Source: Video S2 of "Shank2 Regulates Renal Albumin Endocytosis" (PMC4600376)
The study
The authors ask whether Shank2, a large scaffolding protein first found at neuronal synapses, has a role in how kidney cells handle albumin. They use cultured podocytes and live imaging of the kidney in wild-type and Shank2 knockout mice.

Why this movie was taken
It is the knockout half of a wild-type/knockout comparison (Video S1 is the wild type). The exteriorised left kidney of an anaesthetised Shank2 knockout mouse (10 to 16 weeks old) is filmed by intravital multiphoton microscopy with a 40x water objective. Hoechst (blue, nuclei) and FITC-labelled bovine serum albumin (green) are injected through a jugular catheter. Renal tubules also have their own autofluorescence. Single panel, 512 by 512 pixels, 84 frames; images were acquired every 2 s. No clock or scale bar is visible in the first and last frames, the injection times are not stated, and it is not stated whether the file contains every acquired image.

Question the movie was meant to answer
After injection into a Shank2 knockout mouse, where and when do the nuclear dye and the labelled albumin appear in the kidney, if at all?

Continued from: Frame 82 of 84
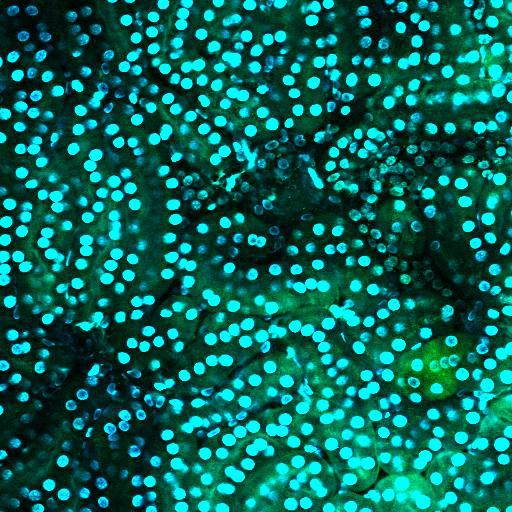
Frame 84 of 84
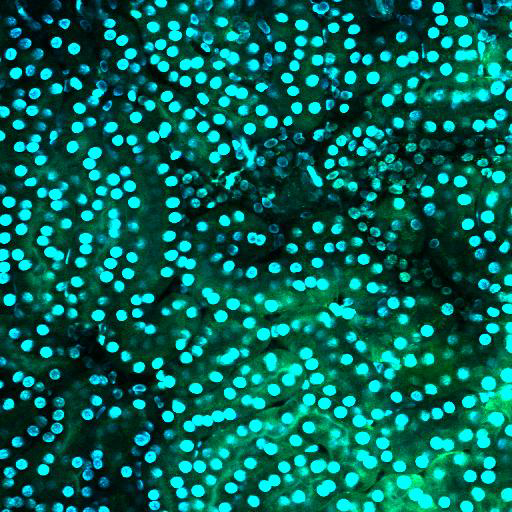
The tubule cells end the movie heavily loaded with Hoechst, and these last changes come from kidney movement. At frame 83 the plane over the upper half briefly passes through what is probably the capsule, where flattened, folded and clumped nuclei, some perhaps from damaged surface cells, replace most of the tubule rows. Below them the tubules are unchanged. By frame 84 the same upper nuclei and the rods in the gap are back, while the lower tubules have shifted in depth; breathing is a plausible cause. Since capsular nuclei lie so close above the gap, the rods may be capsular, not only endothelial or interstitial.

The strongly glowing tubule section is unchanged at frame 83 and fades to a weak haze in the same place after the shift, so its brightness depends on depth and shows no progressive albumin uptake. Probable capillary slits stay dark to the end. Hoechst delivery is clear, but FITC-albumin is not convincingly detected in plasma, lumens or cells. Without visible labelled plasma or an identified glomerulus, this cannot show how Shank2 loss affects filtration or uptake.

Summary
The kidney cortex normally receives plasma filtered by glomeruli, and its proximal tubule cells retrieve the albumin that leaks through. At the start, tubule cells show only autofluorescence, with granules, probably lysosomes, often near the lumen, and one lower tubule with a diffuse haze. Times are nominal, because the recording has gaps. By 14 s (frame 8) blood has delivered dye, most likely Hoechst, which enters the tubule walls from the capillary side. From 22 to 44 s tubule nuclei gain stained rims, and by 76 s (frame 39) many are solid. The central coil, still mostly ring-stained at 76 s and 106 s (frames 39 and 54), has many filled nuclei by 166 s (frame 84). The rods in the gap show that frames 54 and 84 share nearly the same plane, and the same crowded, coil and lower-left nuclei are brighter at the later time, so loading was slow there, not blocked. Dark or dim scans at frames 51–53, 75–77 and 80–81 reflect motion, refocusing or lost signal, since stained nuclei returned each time.

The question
The movie answers partly: clearly for Hoechst, not for albumin. Hoechst arrives between frames 6 and 8, enters many tubule nuclei by frames 12–23, and persists to frame 84. FITC-albumin is never convincingly seen. Probable capillary slits stay dark wherever they can be judged, and no glomerulus is identified. The brush-border lines (visible from frame 24) have the FITC-to-Hoechst signal ratio of nearby cytoplasm, about 1.5, and do not build up, so Hoechst is their likelier source. In the wild-type companion movie, dark capillaries fill clearly with FITC signal between about frames 54 and 58, with bright lines reaching a ratio near 5; nothing like this happens here. So either no detectable labelled albumin reached this field during the filming, or it fell below detection. Without visible labelled plasma, absent uptake here cannot be assigned to losing Shank2; that needs known injection times and matched settings.

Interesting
1. Neighbouring cells load Hoechst at different rates, and many nuclei fill from rim to core (frames 12–54). Crowded, probably distal cells lag, perhaps through lower entry, stronger export or poorer supply. The difference is fairly certain, its cause is not. Segment markers and a Bcrp inhibitor could test it.

2. Several proximal tubules have nearly closed lumens, their apical surfaces meeting as single lines (frames 24–54). This could mean low filtration from anaesthesia, surgery or low blood pressure, which would also limit albumin delivery. I am moderately sure of the narrowing and unsure of its cause. A freely filtered dye with blood-pressure recording would test it.

3. One lower tubule has a FITC-channel haze that already stands out at frames 3–7, before either dye, and returns whenever its depth does (frames 13–16, 25–35, 82–83, weakly at 84). It is therefore largely autofluorescent, perhaps an injured segment. It is several times brighter at frame 82 than at the start, which depth, settings or a little albumin could explain. I am confident of the early haze and unsure of the later gain; spectral imaging before and after albumin, with megalin blockade, would separate these.

